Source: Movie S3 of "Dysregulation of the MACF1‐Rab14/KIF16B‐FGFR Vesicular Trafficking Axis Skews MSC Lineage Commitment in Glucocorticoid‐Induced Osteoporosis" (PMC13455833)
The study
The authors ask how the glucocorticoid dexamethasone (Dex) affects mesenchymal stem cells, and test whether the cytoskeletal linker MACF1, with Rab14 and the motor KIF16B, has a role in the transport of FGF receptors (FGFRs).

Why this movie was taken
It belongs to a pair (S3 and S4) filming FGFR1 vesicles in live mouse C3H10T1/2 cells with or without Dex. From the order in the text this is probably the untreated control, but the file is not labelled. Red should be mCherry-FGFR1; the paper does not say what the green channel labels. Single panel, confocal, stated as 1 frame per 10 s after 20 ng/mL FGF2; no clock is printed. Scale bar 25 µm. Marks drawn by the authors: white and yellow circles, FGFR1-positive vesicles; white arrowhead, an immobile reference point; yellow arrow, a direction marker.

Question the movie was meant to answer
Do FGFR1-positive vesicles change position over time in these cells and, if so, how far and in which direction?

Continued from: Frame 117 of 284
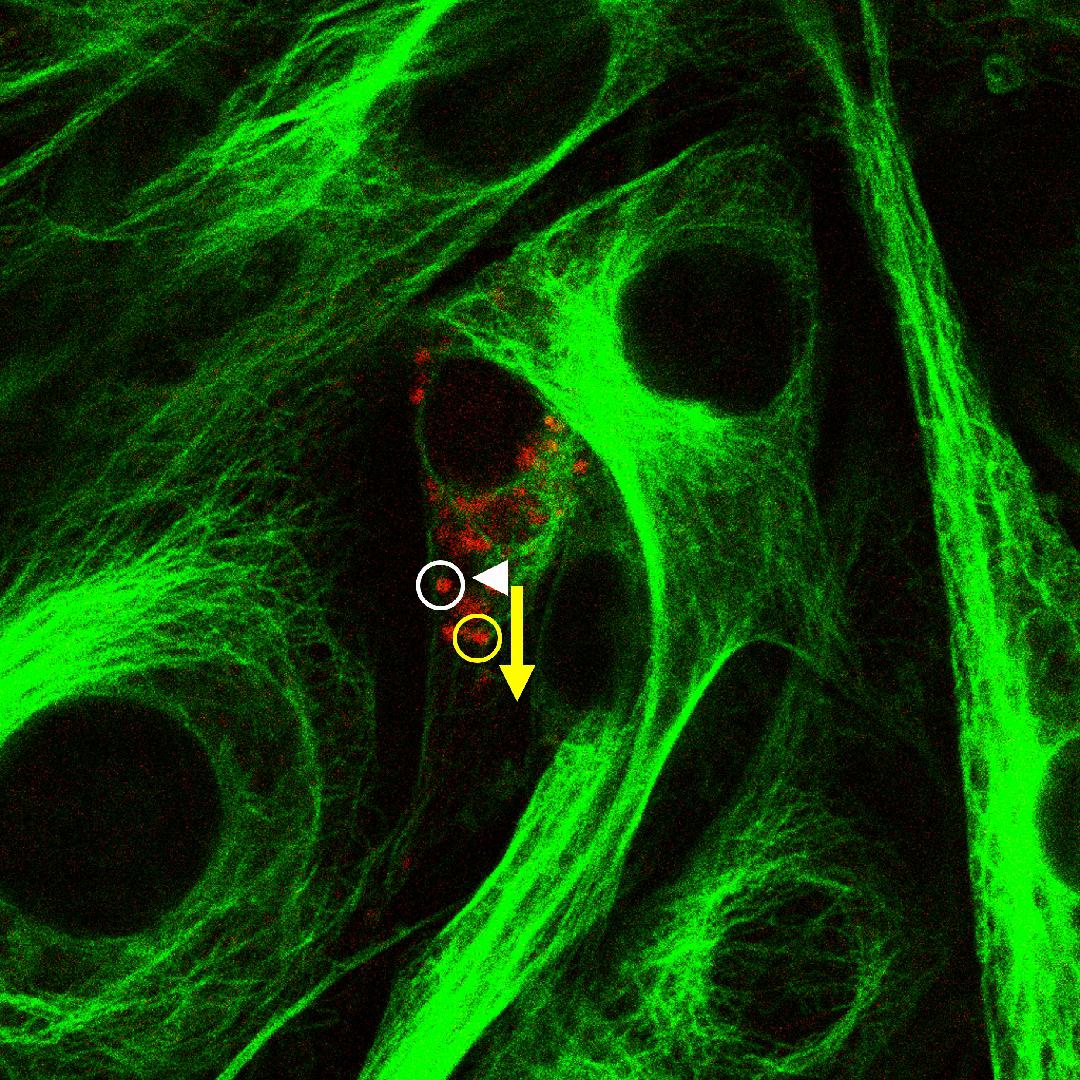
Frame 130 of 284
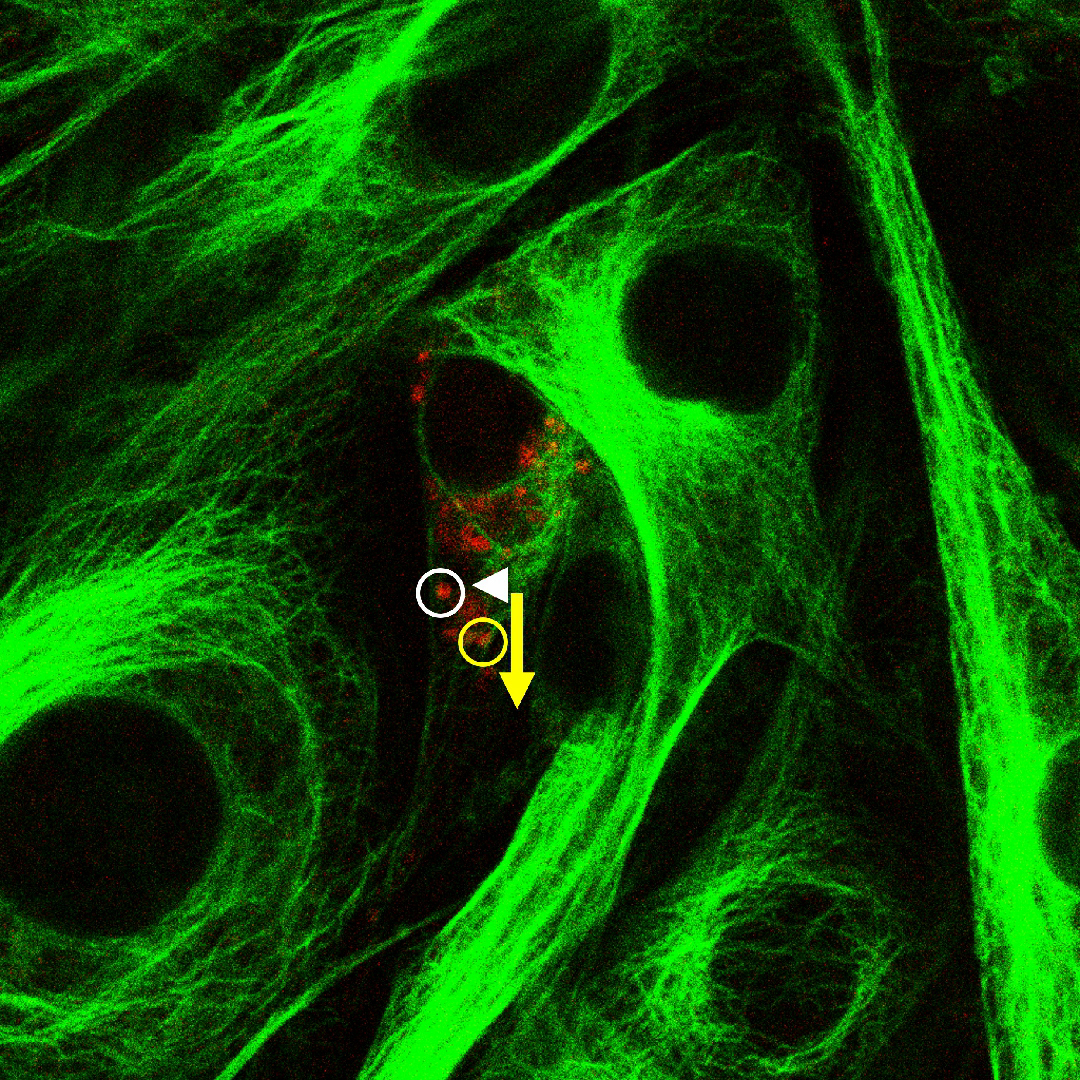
The clearest FGFR1 movement here is inward, out in the thin process. The nearer of its two faint receptor puncta advances about 0.8 µm toward the cell body while the farther one and the nearby filaments stay put, so the process is not simply retracting. Dynein-driven return of an endosome toward the nucleus would fit, as would a diffusive hop; this is the opposite of delivery.

The circled carriers show no outward run. The white-circled vesicle creeps about 0.6 µm outward again, while the yellow-circled one shifts only 0.3 to 0.4 µm, so the pair's spacing along the arrow narrows by about 0.4 µm, the opposite of the yellow-circled carrier pulling ahead. The two small outward shifts of the white-circled vesicle largely reverse its earlier inward one. This fits loose tethering or alternating motor pulls better than a sustained kinesin run.

A thin filament now stands out more clearly across the perinuclear receptor pool, whose lower edge looks more compact while other puncta fade. Filament rearrangement, endosome clustering or a slight focus change could each explain this.

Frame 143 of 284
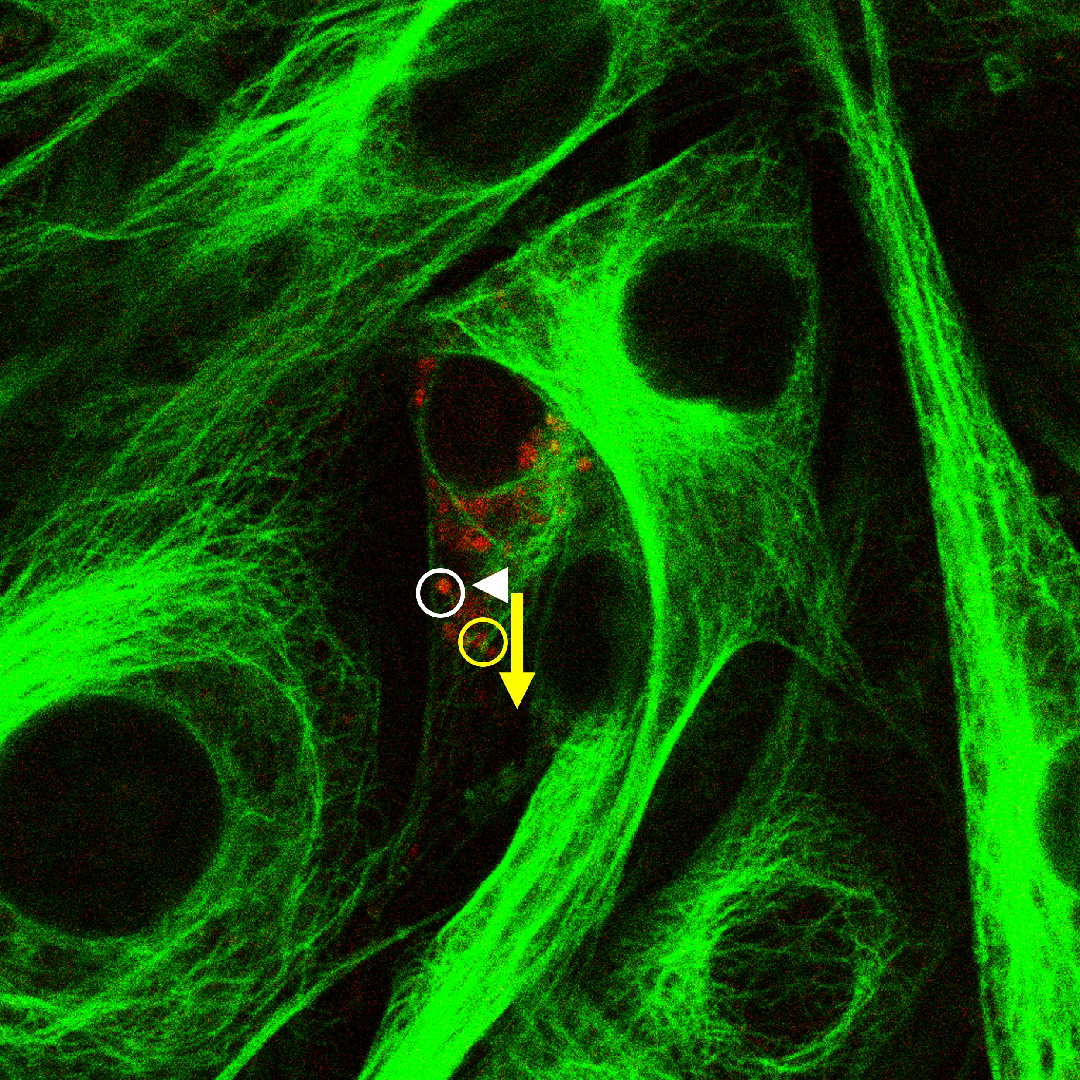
The circled FGFR1 carriers still jostle locally without sustained outward transport. The white-circled vesicle steps about 0.5 µm back toward the nucleus, undoing its last outward shift, while the main receptor clump just inward of it stays put. Such reversals fit a loosely tethered endosome or alternating motor pulls better than a kinesin run.

The yellow-circled receptor signal is dimmer and broken up, with a second spot now at the circle's outer edge. That could be a small outward step of about 1 µm, a splitting endosome, or a neighbouring punctum moving in. Since the original signal does not vanish cleanly, its identity is uncertain. The spacing of the pair may have widened, but partly because the reference moved inward.

Puncta at the nucleus's far edge slide roughly 0.5 µm along it, so small movements are not limited to the circled vesicles. In the thin process the nearer punctum gains another 0.5 to 0.6 µm toward the cell body, while the farther one moves about 0.3 µm. Successive steps the same way suit slow inward transport of an endosome better than random jitter. The filament crossing the perinuclear pool sharpens, perhaps through a slight focus change.

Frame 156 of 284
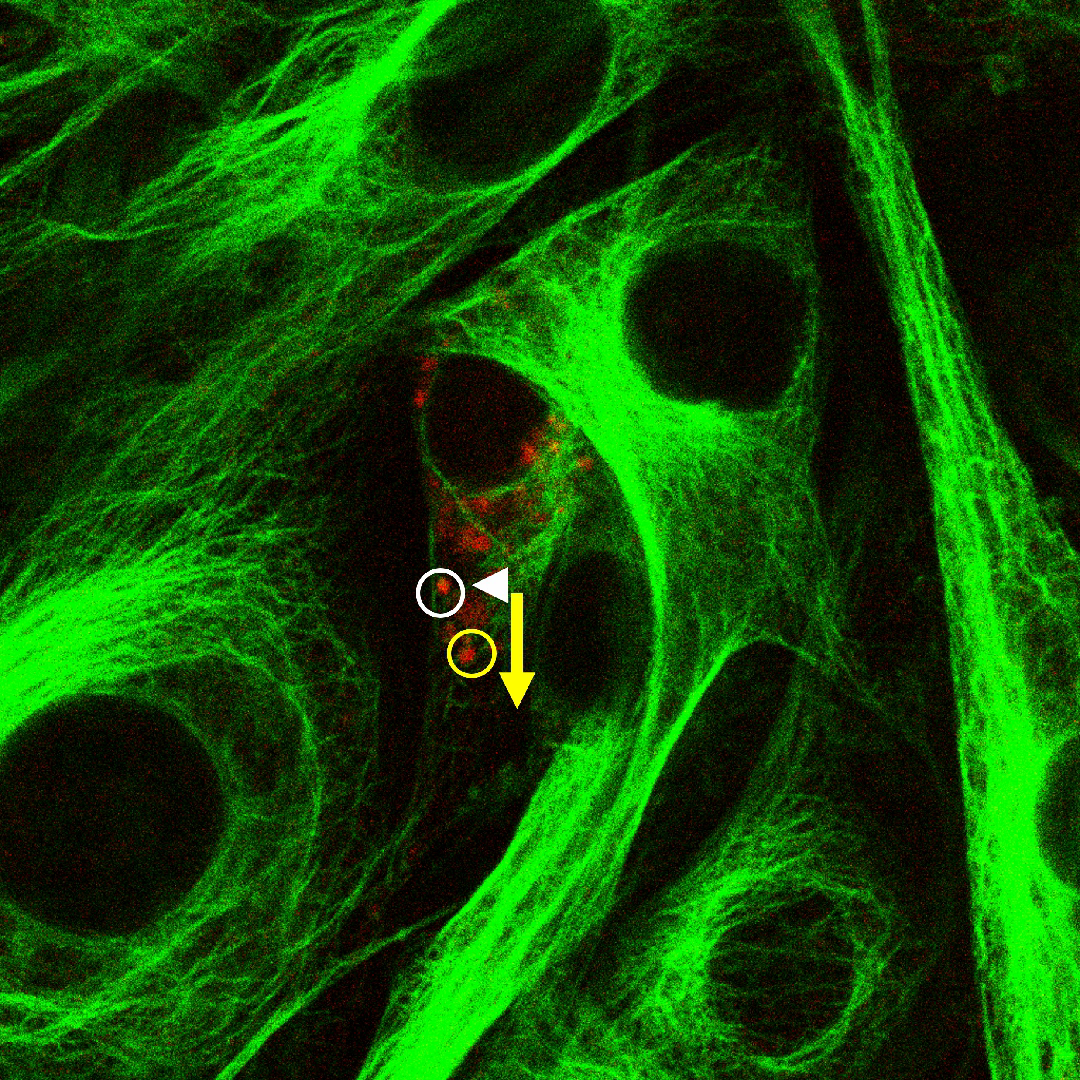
The yellow-circled FGFR1 carrier gives the clearest hint of outward movement so far, because this time the reference holds still. The white-circled vesicle stays put, as does a punctum just inward of the yellow circle, while the broken-up receptor signal is replaced by one compact, brighter punctum. Measured from the former inner spot, that punctum lies about 1.4 µm farther along the arrow and roughly 1 µm sideways, so bulk flow is an unlikely cause.

A short kinesin-driven step, perhaps by KIF16B, would fit, but so would a brief diffusive hop. The identity is also unsettled: if the carrier was instead the spot at the circle's outer edge, it moved about 2 µm sideways with almost no outward gain. Two fragments merging, or a vesicle rising into focus, could likewise produce the brighter punctum.

The perinuclear pool keeps its place while fine strands over the neighbouring lower nucleus thin, so focus may have shifted. Receptor in the thin process does not increase, so delivery remains unsupported.

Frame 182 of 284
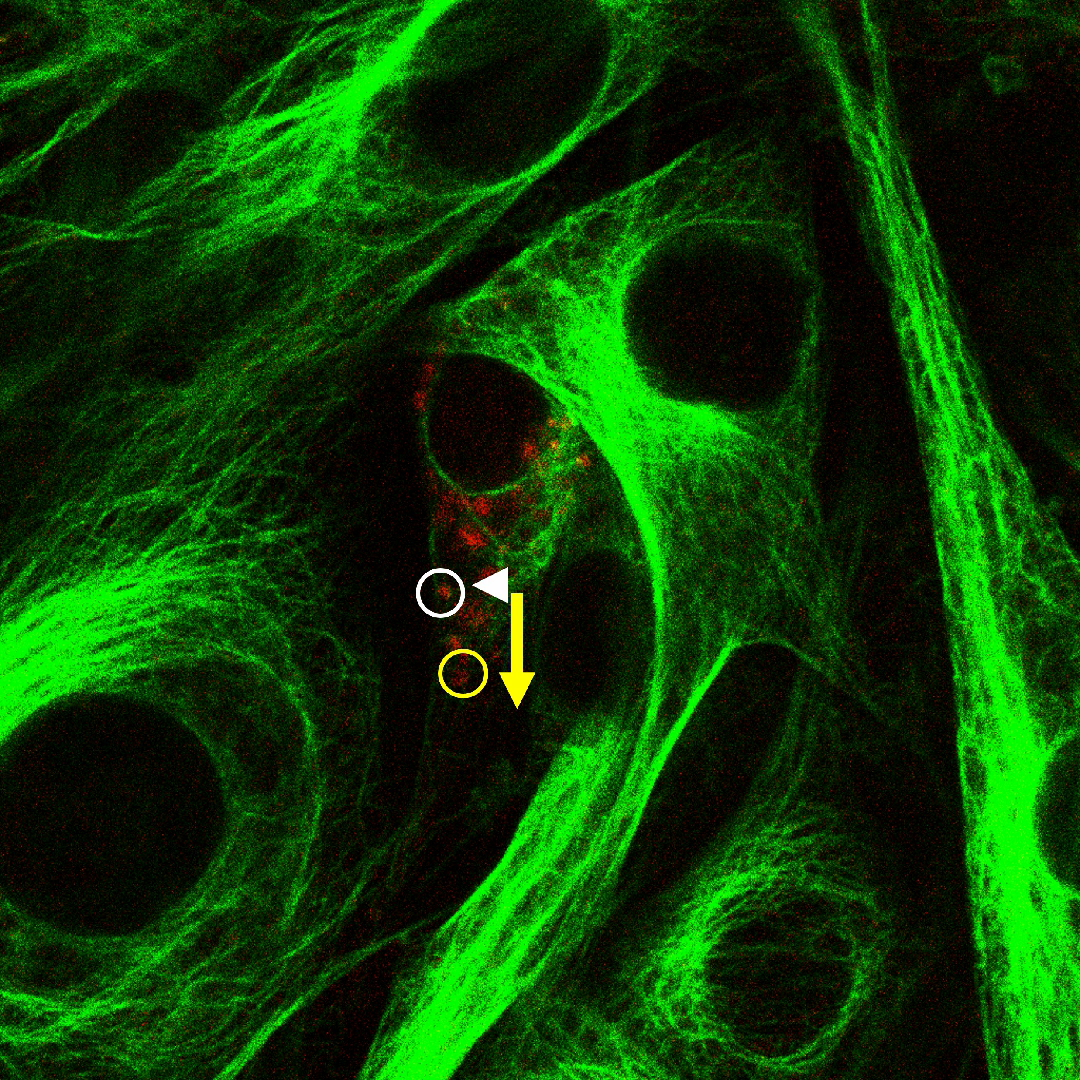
The yellow-circled FGFR1 carrier takes a larger apparent outward step, but not a steady run. Its punctum first stays at the same distance and breaks up; the circled signal then lies about 2.2 µm farther along the arrow. The white-circled vesicle also shifts outward, by roughly 0.5 µm, although its marks stay fixed, leaving about 1.7 µm of relative movement. The main receptor clumps barely move, so whole-cell drift cannot explain it.

A pause followed by a short kinesin-driven step would fit, and KIF16B is a candidate. Identity remains weak, however: the newly circled signal is dim and diffuse, and another spot now lies just inside the circle toward the nucleus. That spot could be the original carrier, a fragment of it, or the neighbouring punctum that has itself moved outward, in which case local cytoplasmic flow is possible.

In the thin process the nearer punctum goes the other way, about 1 µm farther toward the cell body, before becoming almost too faint to follow. Most receptor puncta dim together, favouring bleaching or defocus over surface delivery. The main filament bundles persist.

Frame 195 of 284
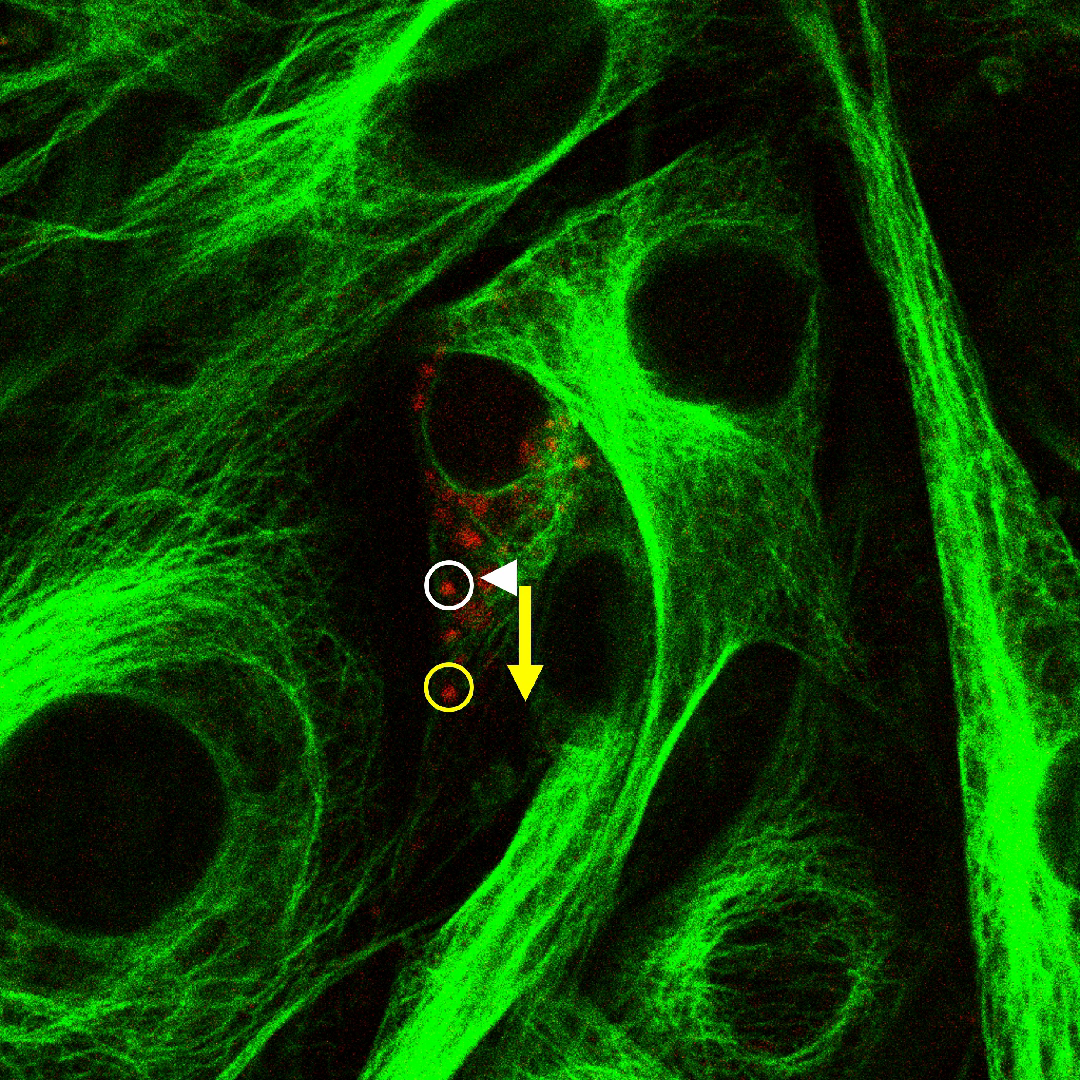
The yellow-circled FGFR1 carrier appears to take another outward step, and this strengthens the case for directed motion. Its punctum now lies about 1.4 µm farther along the arrow and about 1 µm sideways. The white-circled vesicle shifts about 0.3 µm and the punctum between the two about 0.8 µm the other way. The two circled carriers therefore separate along the arrow by about 1.6 µm. Neighbours moving the opposite way make the local flow considered last time a poor explanation for this step.

Successive outward gains with pauses would suit kinesin transport, with KIF16B a candidate, although the sideways component and the earlier reversals still allow diffusive hops. The carrier's identity remains uncertain, because a faint spot now sits just inward of its previous place and could be the original or a remnant.

Several puncta sharpen together, so the carrier's brightening is probably improved focus and not receptor gain. In the thin process the nearer punctum is visible again but does not continue its inward creep.

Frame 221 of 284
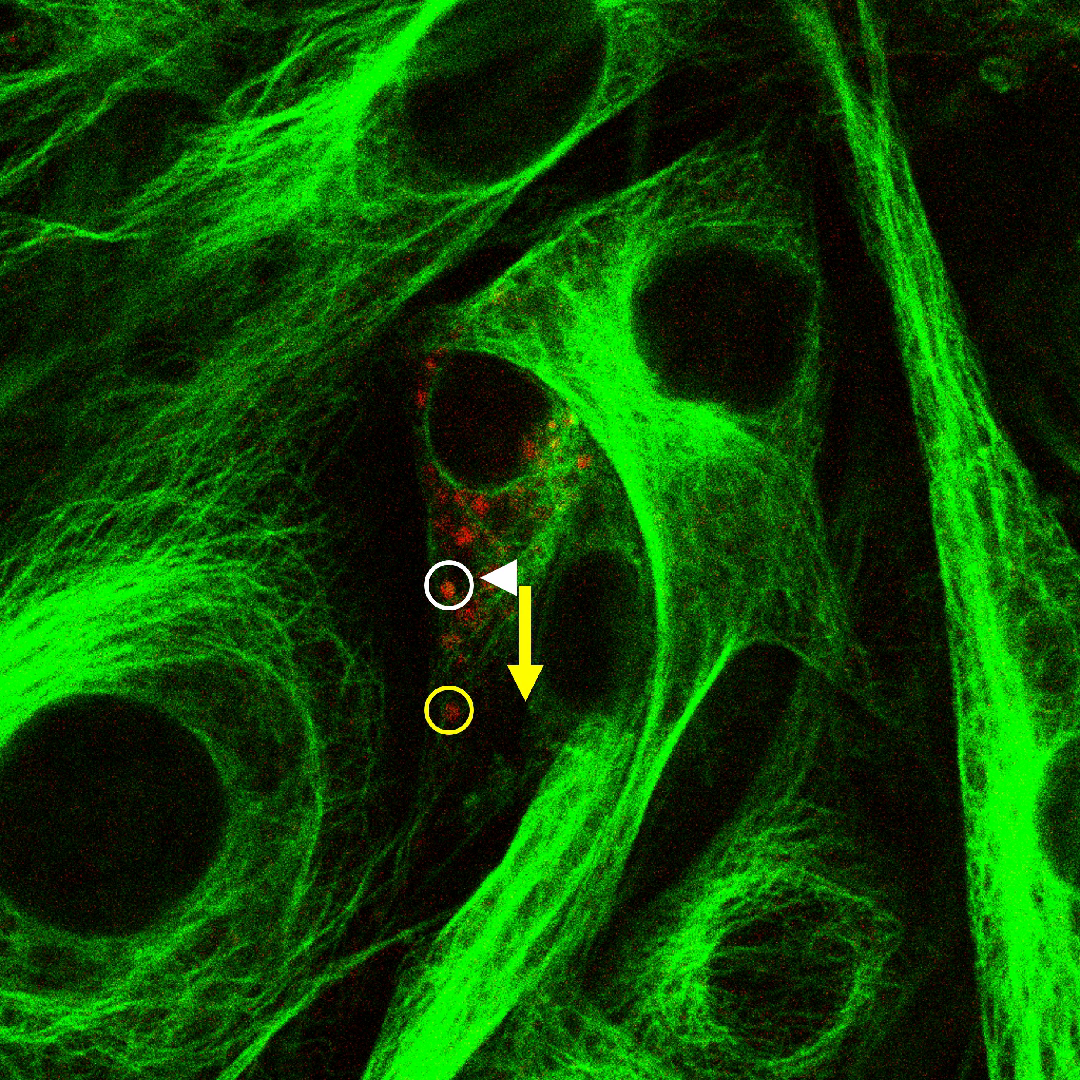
The yellow-circled FGFR1 carrier keeps moving outward, and this is the best evidence so far for directed transport. It advances about 1.7 µm along the arrow in two steps with little sideways movement and leaves no bright remnant, so its identity is more secure than before. The white-circled vesicle stays within a few tenths of a micrometre. The punctum between them follows by only about 0.5 µm, so bulk flow explains little of the advance.

A kinesin such as KIF16B could produce this progress, but neither motor nor track is resolved here, and a biased run of diffusive hops remains possible. If each new image represents 10 s, the average is just below 0.1 µm/s, slower than the roughly 0.3 µm/s reported for endosomes on long runs (PMC10494930), which implies pauses or drag. The carrier's dimming fits defocus or bleaching and does not show fusion with the surface.

The pair is again about 11 µm apart, as in the opening still, which supports the view that the still was taken late in the sequence.

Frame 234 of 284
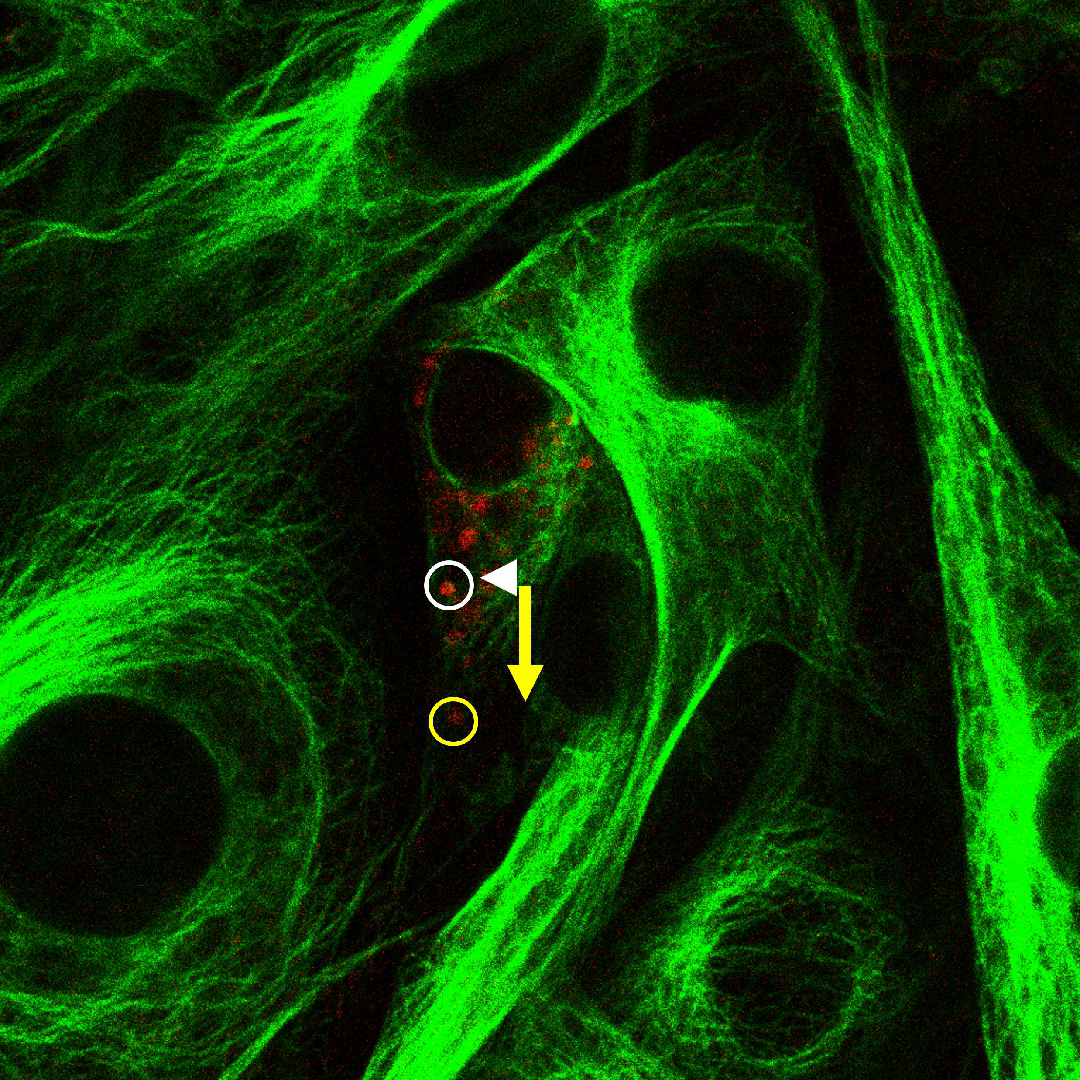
The yellow-circled FGFR1 carrier slows almost to a halt after its outward run. Its mCherry-FGFR1 punctum gains only about 0.4 µm along the arrow, with a similar sideways shift, although its circle moves about 1 µm and now sits ahead of it. The white-circled vesicle and main perinuclear clump stay within about 0.2 µm, while the punctum between the circled pair drifts slightly inward, so this small advance is barely above the local jitter. The earlier gain is kept, however.

A run followed by a pause fits a carrier whose kinesin detaches, meets an obstacle or is balanced by dynein, but it fits uneven diffusion too. The punctum looks dimmer and more diffuse. Bleaching or defocus is likely, since the filament across the perinuclear pool and fine strands elsewhere also fade; it is not evidence that receptor has reached the surface. Receptor in the thin process again shows no increase.

